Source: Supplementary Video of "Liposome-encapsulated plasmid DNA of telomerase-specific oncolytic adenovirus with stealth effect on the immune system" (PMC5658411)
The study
The authors package plasmid DNA of TelomeScan, a GFP-expressing adenovirus designed to replicate selectively in tumour cells, in liposomes (Lipo-pTS), and test its effects on cancer cells in culture and in mice.

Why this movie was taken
It accompanies the cell viability tests in culture. HCT116-RFP human colon carcinoma cells (red fluorescent protein) were given one of three treatments, shown side by side and labelled: PBS (left), Lipo-pGFP (middle; liposomes with a control plasmid expressing GFP but no virus) and Lipo-pTS (right). Red is the RFP of the cancer cells; green is GFP expressed from the delivered DNA. The grey/white signal is probably transmitted light, but the paper does not say. Images were taken on a confocal laser scanning microscope every 60 minutes for 3 days after treatment. No clock or scale bar is visible in the frames seen, so the exact time of each frame is unsure; the dose used for this movie is not stated.

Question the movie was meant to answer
How do cell number, cell appearance and GFP signal change over time under each of the three treatments, and do the treatments differ?

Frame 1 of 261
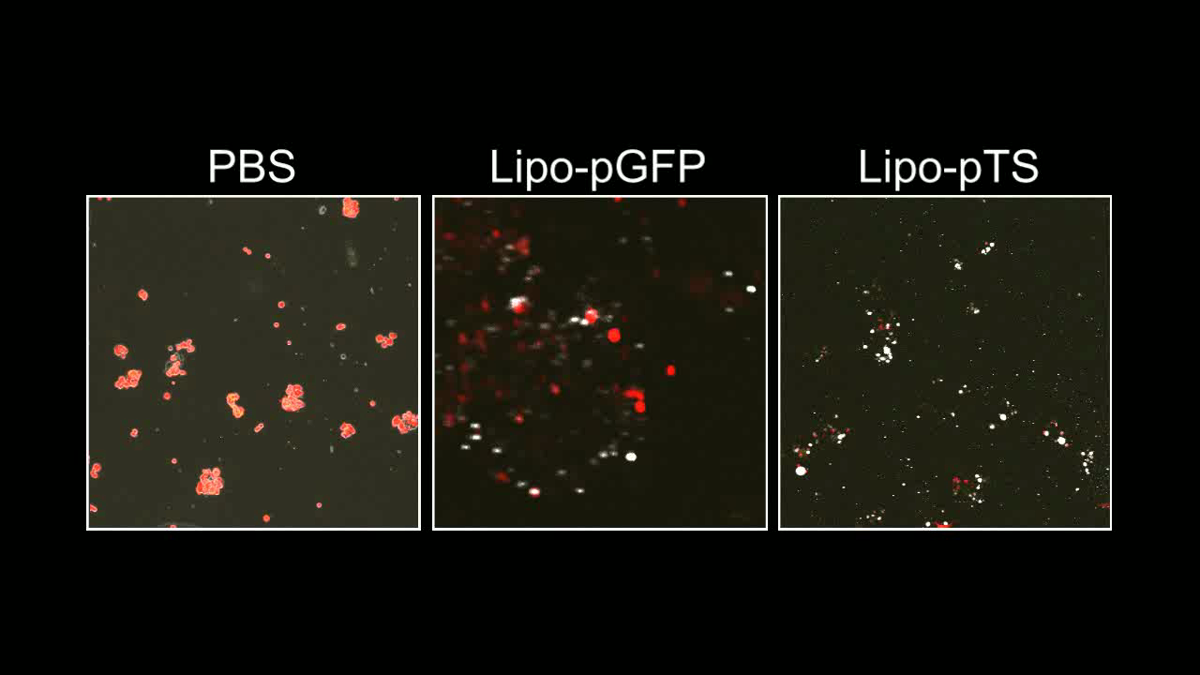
HCT116 colon carcinoma cells are epithelial and grow as cohesive islands held by cell-cell contacts; in culture they generally divide about once a day, so healthy islands should expand several-fold over three days. Their constitutive RFP marks cells that are making protein and holding it behind an intact membrane. Liposomes must carry plasmid into the cell and on to the nucleus before GFP can appear. The control plasmid can only express GFP, whereas TelomeScan, known from other work to drive its early viral genes from the telomerase (hTERT) promoter (PMC7830621), should replicate in tumour cells, lyse them and infect neighbours. Comparing the arms separates the effect of the virus from that of the liposomes.

At the start, the PBS cells are RFP-positive, singly or in small compact clusters with rounded outlines, probably still settling and spreading after plating. The two liposome panels give no usable baseline in this opening image: their layout is that of the movie's last images, with the white bodies where GFP-positive cells lie, so it is probably a misplaced final image. It says nothing about starting cell number, RFP or GFP in those arms, and the white bodies should not be read as liposome aggregates.

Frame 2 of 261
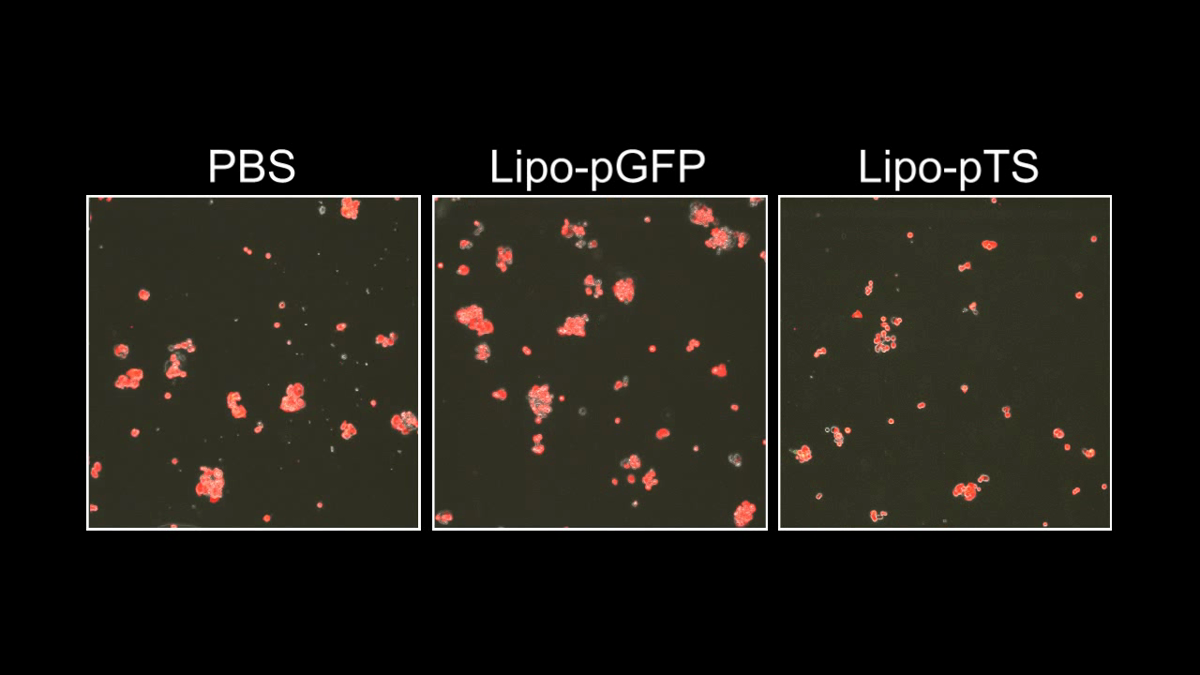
The cancer cells are at the baseline of the experiment, and no treatment effect is visible yet. The PBS clusters keep nearly the same positions and rounded, tightly packed form, so little time has passed for division or spreading. The abrupt appearance of RFP-positive clusters in both liposome arms is too fast for growth or new RFP synthesis; it is probably the true first image replacing a misplaced one, so this is the earliest state against which those arms can be judged.

All three arms start with RFP-retaining cells held together by contacts, but they are not matched. Lipo-pGFP begins with the largest clusters and the most cell-covered area, about 8% of the field against 5 to 6% under PBS, whereas Lipo-pTS begins with fewer, smaller clusters covering about 3%. Because small clusters have fewer neighbours and may take up more liposome per cell, this difference matters for every later comparison. Some pale, RFP-poor cells at cluster edges, clearest under Lipo-pGFP, may be dying or low expressers. No GFP is evident, consistent with plasmid that has not yet been delivered to the nucleus and expressed.

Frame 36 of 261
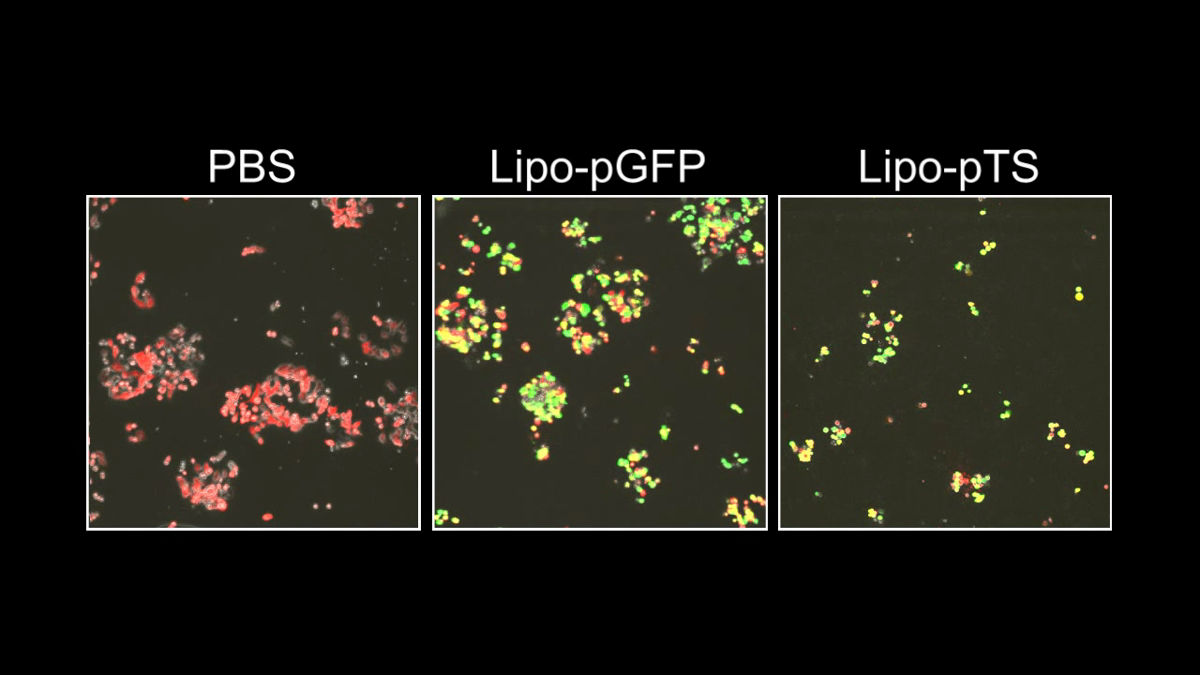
The cells under both liposome treatments have now expressed the delivered DNA. GFP appears first in a few Lipo-pTS cells, soon afterwards under Lipo-pGFP, and then spreads to most cells in both arms, but never under PBS. Many cells keep RFP alongside GFP. Some pale, RFP-poor Lipo-pGFP cells also light up, so at least those were living low expressers rather than dying cells, as I had allowed.

Growth now separates the arms. PBS cells roughly triple the area they cover as islands enlarge, spread and merge, some opening into rings. The large Lipo-pGFP islands double or more, but its small clusters gain little. Lipo-pTS cells also begin to multiply, since a doublet becomes four cells and a single cell becomes three, but then stop with only about a fifth more area. Both liposome arms therefore hold back small clusters, so delivery or DNA stress could explain this as well as early viral interference.

In the lowest Lipo-pTS cluster, RFP-positive fragments scatter around the central cells, which suggests that some cells there break up. In published TelomeScan, a CMV promoter drives GFP (PMC7830621), so this signal shows delivery and expression, not yet viral replication or lysis.

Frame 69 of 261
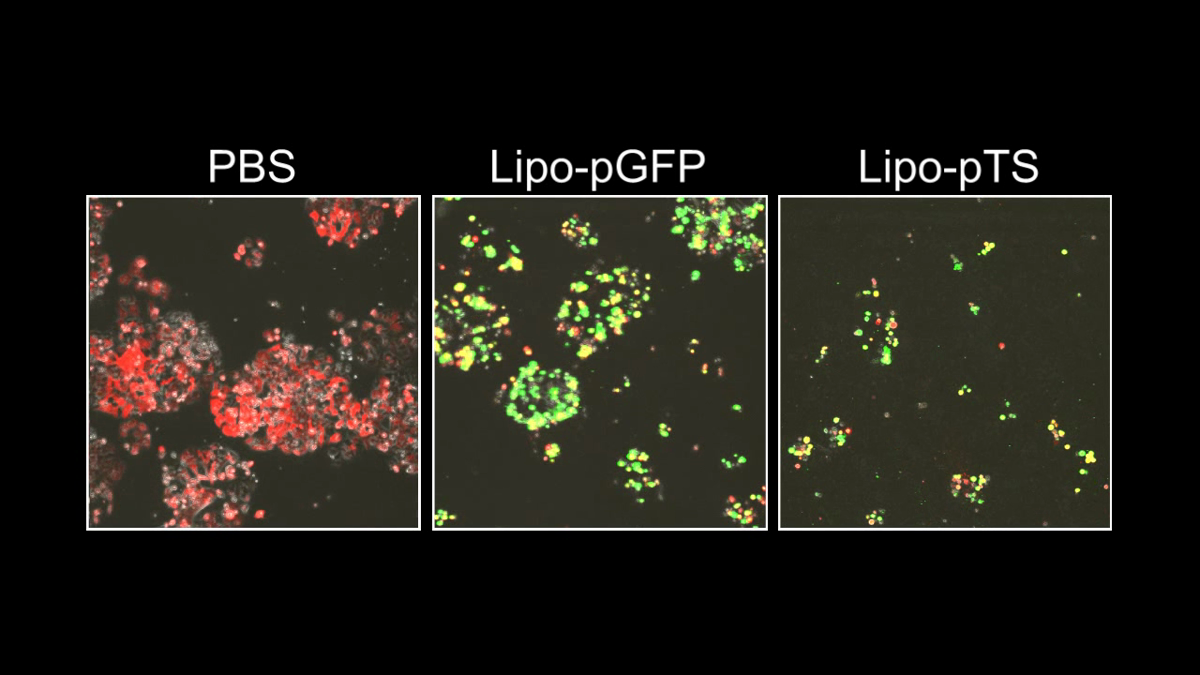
The PBS islands are in vigorous growth: dividing cells fill the islands, the large central ring closes into a continuous sheet, and neighbouring margins meet. The closure comes fairly abruptly, so cells moving in and a change of focal plane may both add to division.

Lipo-pGFP cells grow selectively. The larger colonies widen only a little, and the round one loosens into a ring of GFP-positive cells around dimmer ones. GFP-poor cells now lie between bright ones, probably because division dilutes a plasmid that does not replicate. The small clusters barely gain cells.

Lipo-pTS clusters do not expand, but neither do Lipo-pGFP clusters of the same starting size: both have reached only about 1.2 times their initial area, against about six times for small PBS clusters. The stall therefore points first to the liposomes or delivered DNA, and a viral share cannot be separated from it. Many Lipo-pTS cells shrink to compact bright bodies, and some lose GFP or disappear, which suggests death or detachment; no outward spread of GFP shows infection of neighbours.

RFP fades across the cells of both liposome arms but not under PBS, which argues against simple bleaching and for failing protein synthesis or leaky cells.

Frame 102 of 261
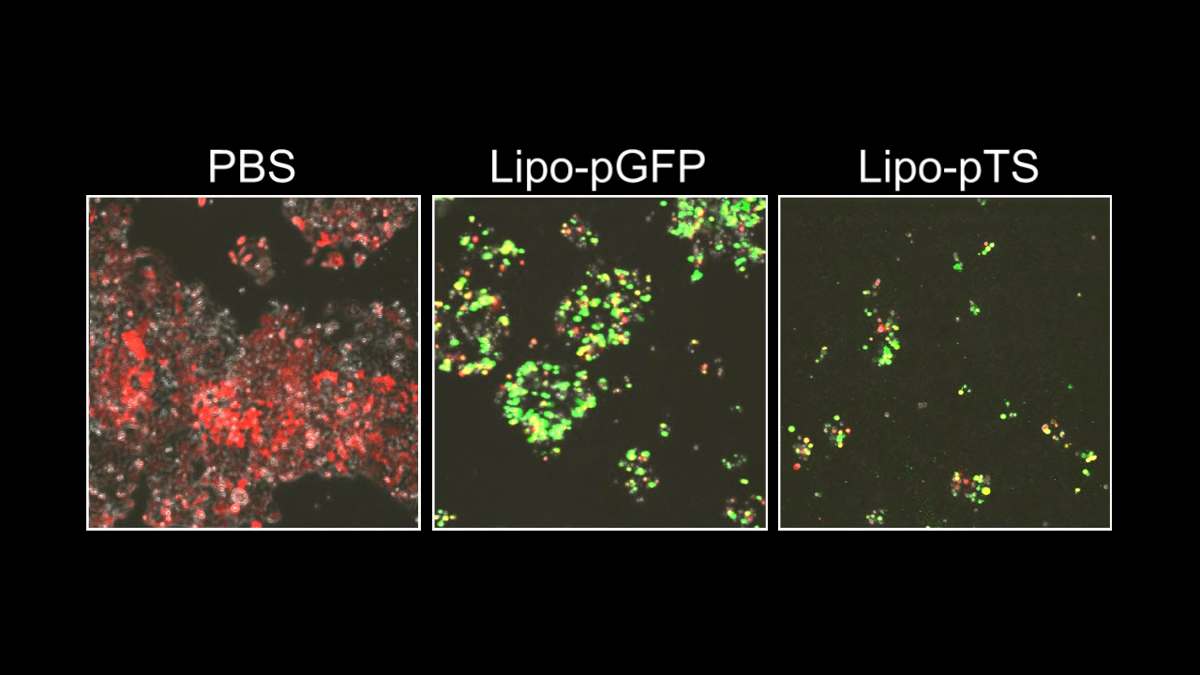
The PBS cells are turning separate islands into one nearly continuous epithelial sheet. Division probably supplies the cells, while the advancing margins bridge the gaps: the left and central islands join first, then the lower island. RFP weakens over much of the sheet but remains intense in patches. Because the cells stay densely packed as it fades, this probably reflects spreading, focal plane and differences in expression or piling rather than loss of viability.

Under Lipo-pGFP, the round colony keeps widening and takes in the small cluster beside it. Its GFP-positive cells look broader and less rounded, suggesting that they have attached and spread, so strong GFP is compatible with living, growing cells. The small clusters do worse than stall: many of their cells dwindle to pale shells that lose both RFP and GFP, which suggests death, perhaps because liposome stress hits sparse cells hardest.

Lipo-pTS cells show attrition rather than a sudden collapse. The largest cluster narrows and some isolated cells disappear, while the remainder stay compact. Tiny GFP-positive specks begin to collect below the lowest cluster, perhaps fragments of dying cells. GFP still does not spread outward to neighbours, so viral transmission remains unproven.

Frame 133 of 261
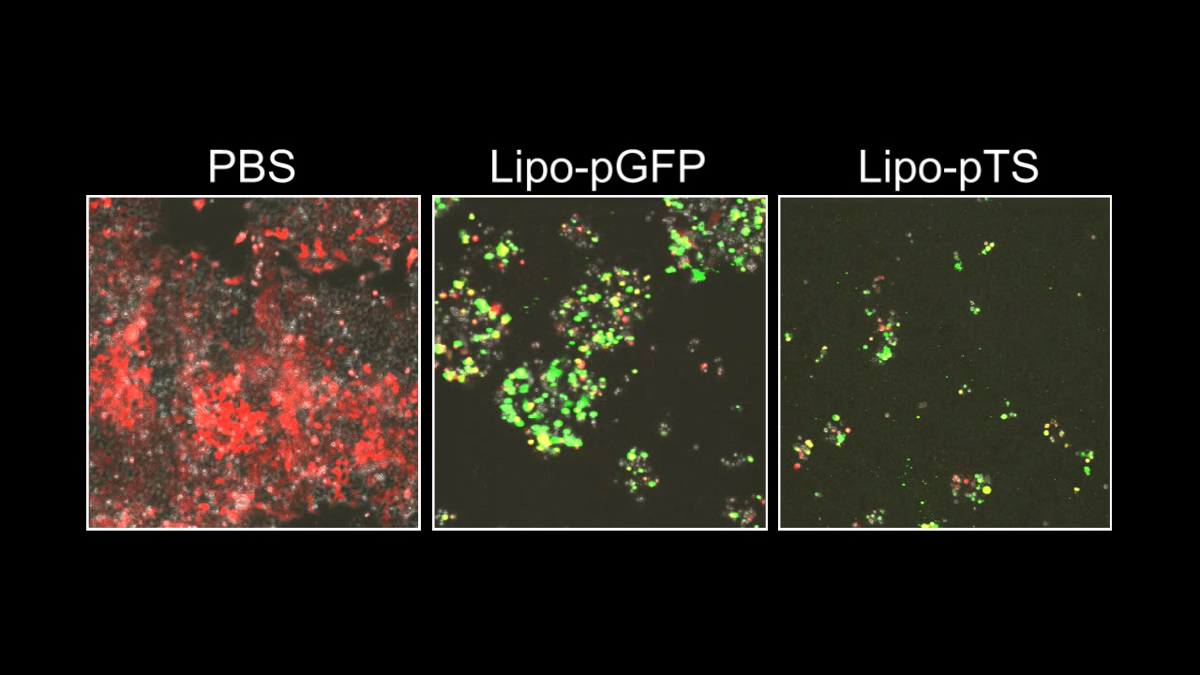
The PBS cells are closing their last gaps and becoming a confluent epithelial sheet. The main margin advances steadily until it meets the island above, taking in the small cluster between them, while the lower gap nearly fills. Cells behind the front settle into a finer, more even packing, as expected when division continues with little free space. RFP strengthens again in broad patches, supporting my view that its earlier fading was not loss of viability; cell piling or focus may contribute.

The large Lipo-pGFP colonies expand more slowly and nearly touch. GFP-poor cells increasingly fill the colony interiors, most clearly in the upper corner colony, consistent with plasmid dilution or preferential growth of poorly transfected cells. Its small clusters keep losing both reporters, consistent with cells dying where they sit.

Lipo-pTS clusters remain stalled, with compact cells and some further GFP loss. The GFP-positive specks near the lower cluster become more numerous, perhaps fragments of dying cells, but a few also appear under Lipo-pGFP, so they are not evidence of viral lysis. No neighbouring cells convincingly gain GFP.

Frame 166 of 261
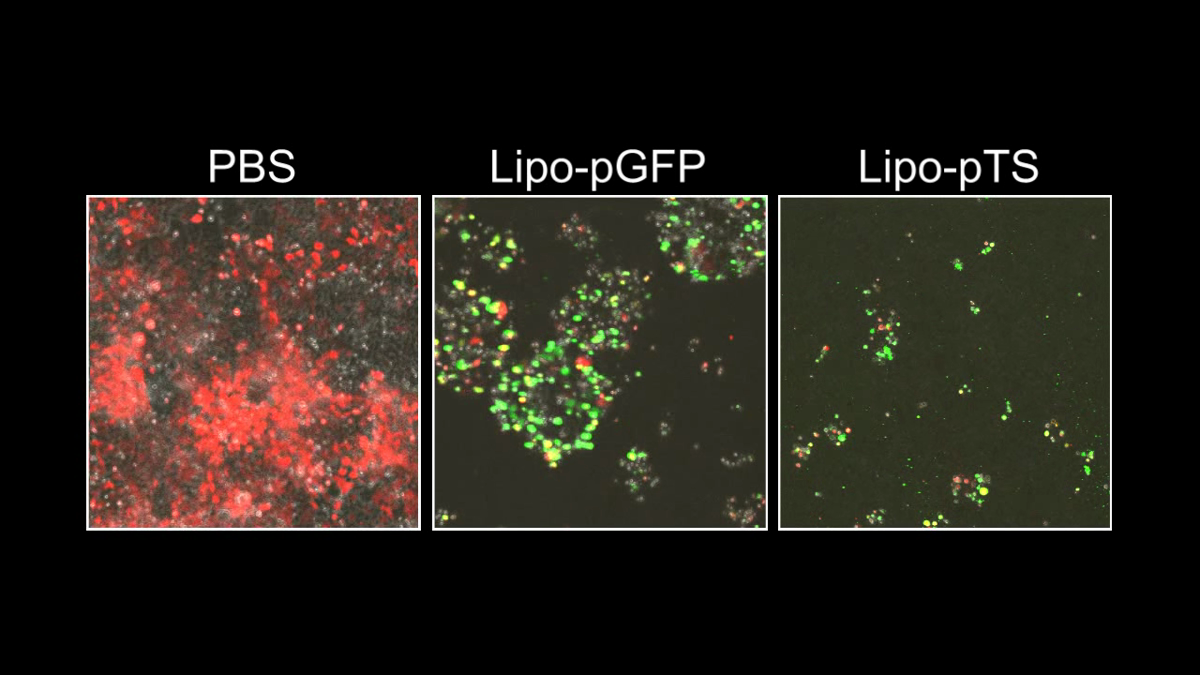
The PBS cells complete their epithelial sheet. The lower gap closes early and the upper one shrinks steadily until almost no bare surface remains, so further division must now crowd or pile cells. RFP becomes more diffuse over the dense patches, consistent with piling, though focus may contribute. A densely packed RFP-poor region beside them persists as its border sharpens, suggesting descendants of low expressers rather than dying cells.

The large Lipo-pGFP colonies join by widening margins: the round colony merges with the one above and nearly meets the left one. GFP-positive cells become sparser, smaller and rounder among GFP-poor cells. Plasmid dilution explains sparser GFP, but the rounding suggests that strong expressers may also be stressed, which qualifies my earlier view that they were growing well. In the small clusters at the lower side, nearly all cells are now pale shells without RFP or GFP; dilution cannot explain this in cells that do not multiply, so they are probably dead.

Lipo-pTS cells barely change: most clusters stay in place, and an isolated GFP-positive body that had drifted in disappears. Unlike the similar-sized control clusters, many keep GFP. Growth failure is sustained, without visible GFP spread to neighbours.

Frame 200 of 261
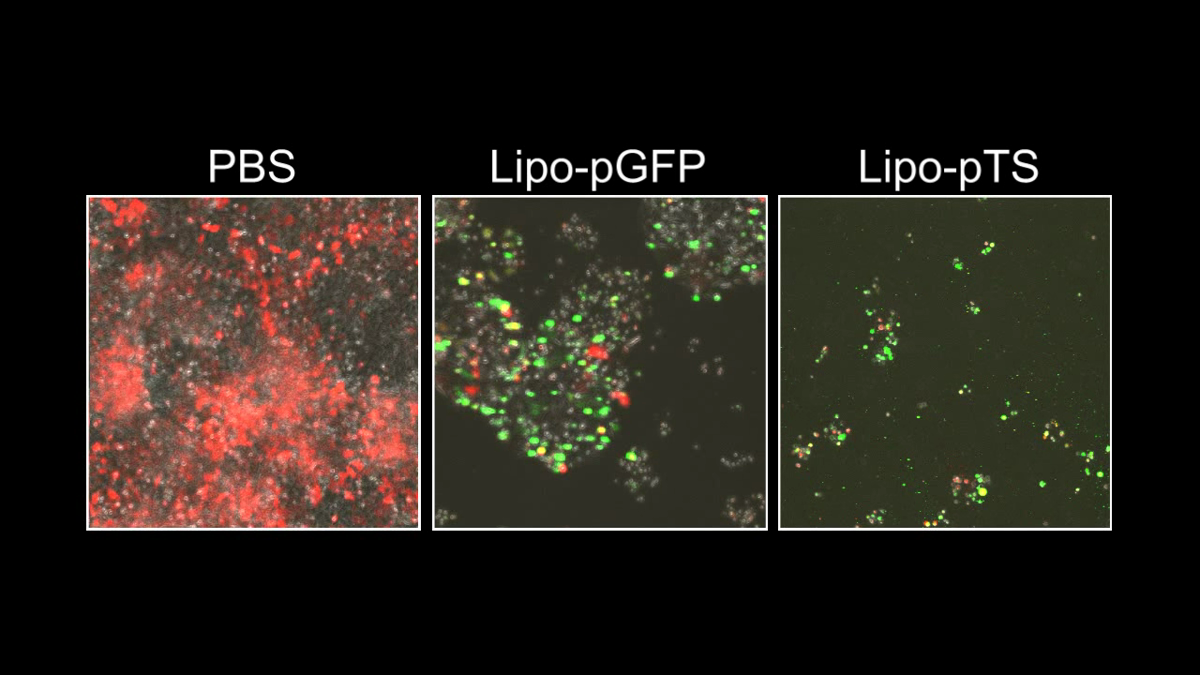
The PBS cells now hold a closed epithelial sheet, so continued division can only crowd or stack them. Their RFP stays strong but blurs further over the dense patches, as expected for piled cells, though focus may contribute. The RFP-poor region persists.

Under Lipo-pGFP, the left and round colonies complete their merger as the cleft between them fills with GFP-poor cells. GFP-positive cells thin out steadily, first in the colony interiors, leaving many survivors along the margins; the upper corner colony loses most of its GFP late. Dilution should dim a whole population gradually, so the dropout of individual bright cells suggests that some strong expressers die, detach or leave the focal plane. A few RFP-bright, GFP-negative cells enlarge and edge outward with the margin, consistent with healthy, untransfected growth.

Lipo-pTS clusters remain arrested and compact. More GFP-positive specks and small bodies scatter near the lower side cluster, probably fragments or detached cells drifting, since their small size and isolation do not resemble newly infected neighbours.

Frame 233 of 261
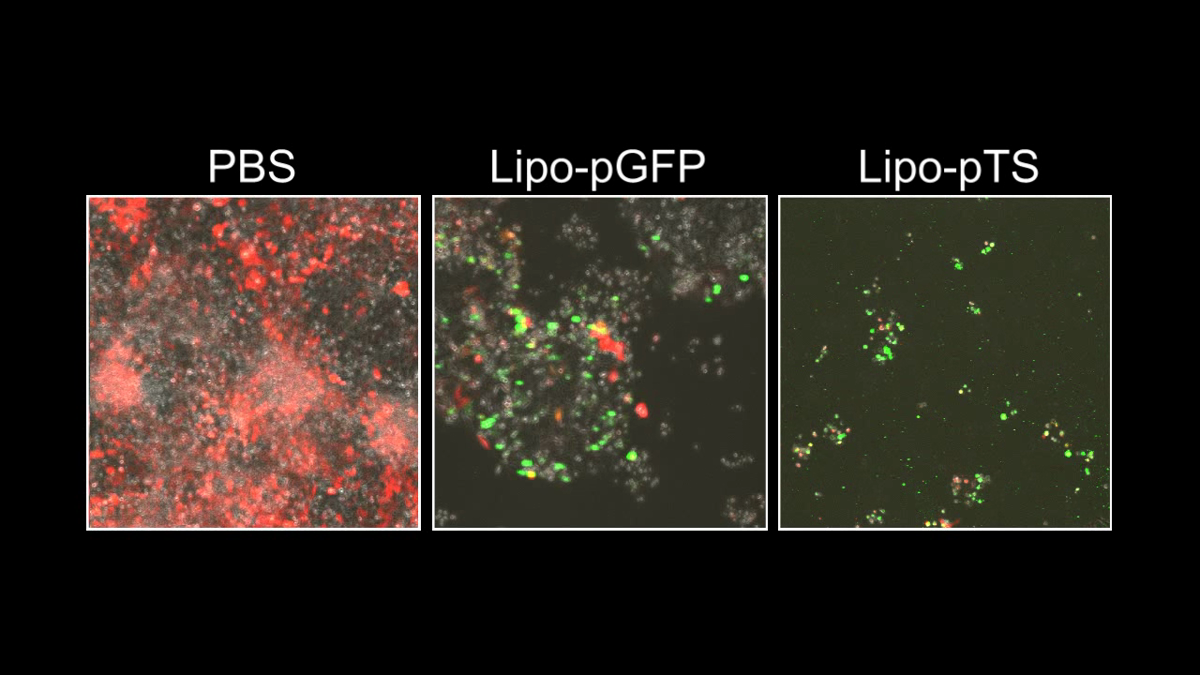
The control-plasmid cells keep growing while losing their reporter. In the merged Lipo-pGFP colony, GFP-positive cells decline steadily, and the upper corner colony loses nearly all of its own, yet GFP-poor cells still fill both. One elongated interior cell shifts from mixed GFP and RFP toward RFP, as expected if plasmid is lost or silenced and existing GFP turns over in a living cell, so dropout need not always mean death. RFP-bright cells stretch and change shape; one at the margin elongates outward, then rounds up just beyond its neighbours, showing motility.

Lipo-pTS clusters remain arrested. A bright double-positive body leaves the lower cluster, and similar bodies appear briefly elsewhere, supporting drifting detached cells rather than new infections. Persistent GFP also shows that many remaining cells have not lysed.

The PBS sheet stays closed. RFP fades over its dense patches while larger RFP-bright cells stand out, probably through crowding and focal shifts, without visible cell loss.

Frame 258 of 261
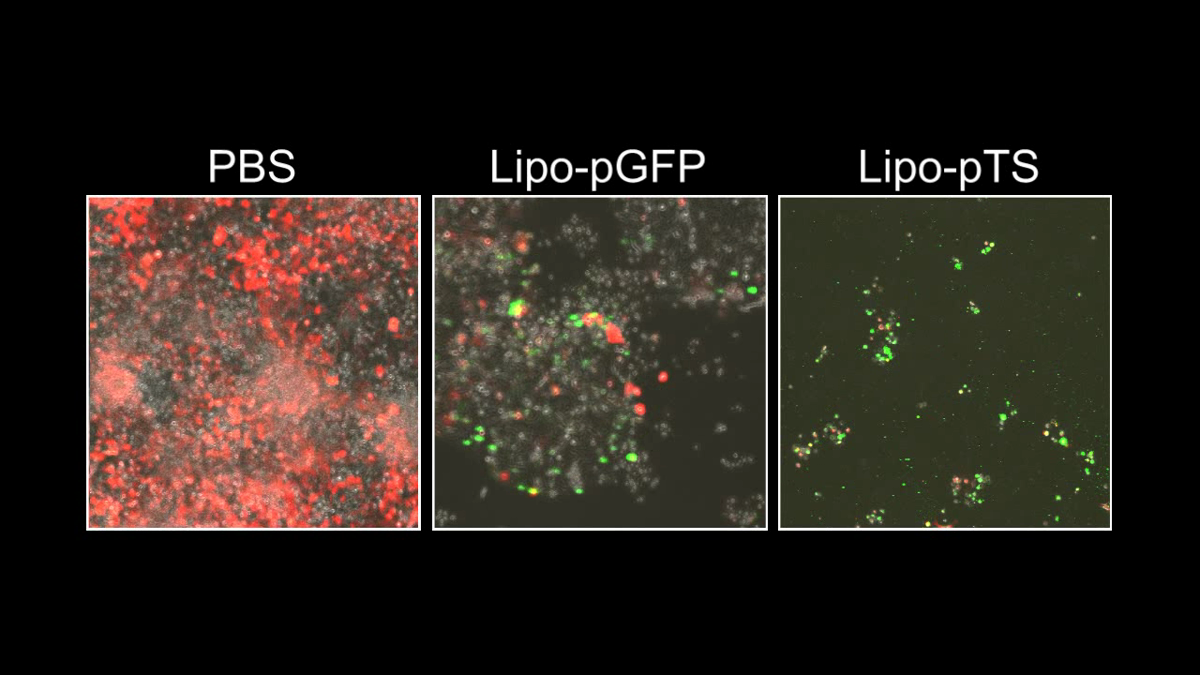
The control-plasmid cells complete most of their shift from GFP-positive to GFP-poor. In the interior of the merged Lipo-pGFP colony, many bright cells fade to faint, diffuse GFP before becoming hard to see, while the cells around them remain packed. This supports plasmid dilution or silencing with GFP turnover more than wholesale death, though piling or focus may add to the dimming. GFP persists mainly at the margin. There, an RFP-bright cell stretches outward, then two rounded cells lie near its former ends, probably daughters of a division, although one could have entered the focal plane.

The PBS sheet stays closed and its RFP recovers in broad patches, so the earlier fading was reversible. One RFP-bright cell spreads into a triangle and then contracts, showing that cells still remodel their shape within the crowd.

Lipo-pTS clusters remain small, compact and GFP-positive. A few more bodies gather near the lower clusters, but the movie ends with arrested growth and slow loss rather than visible lysis or infection of neighbours.

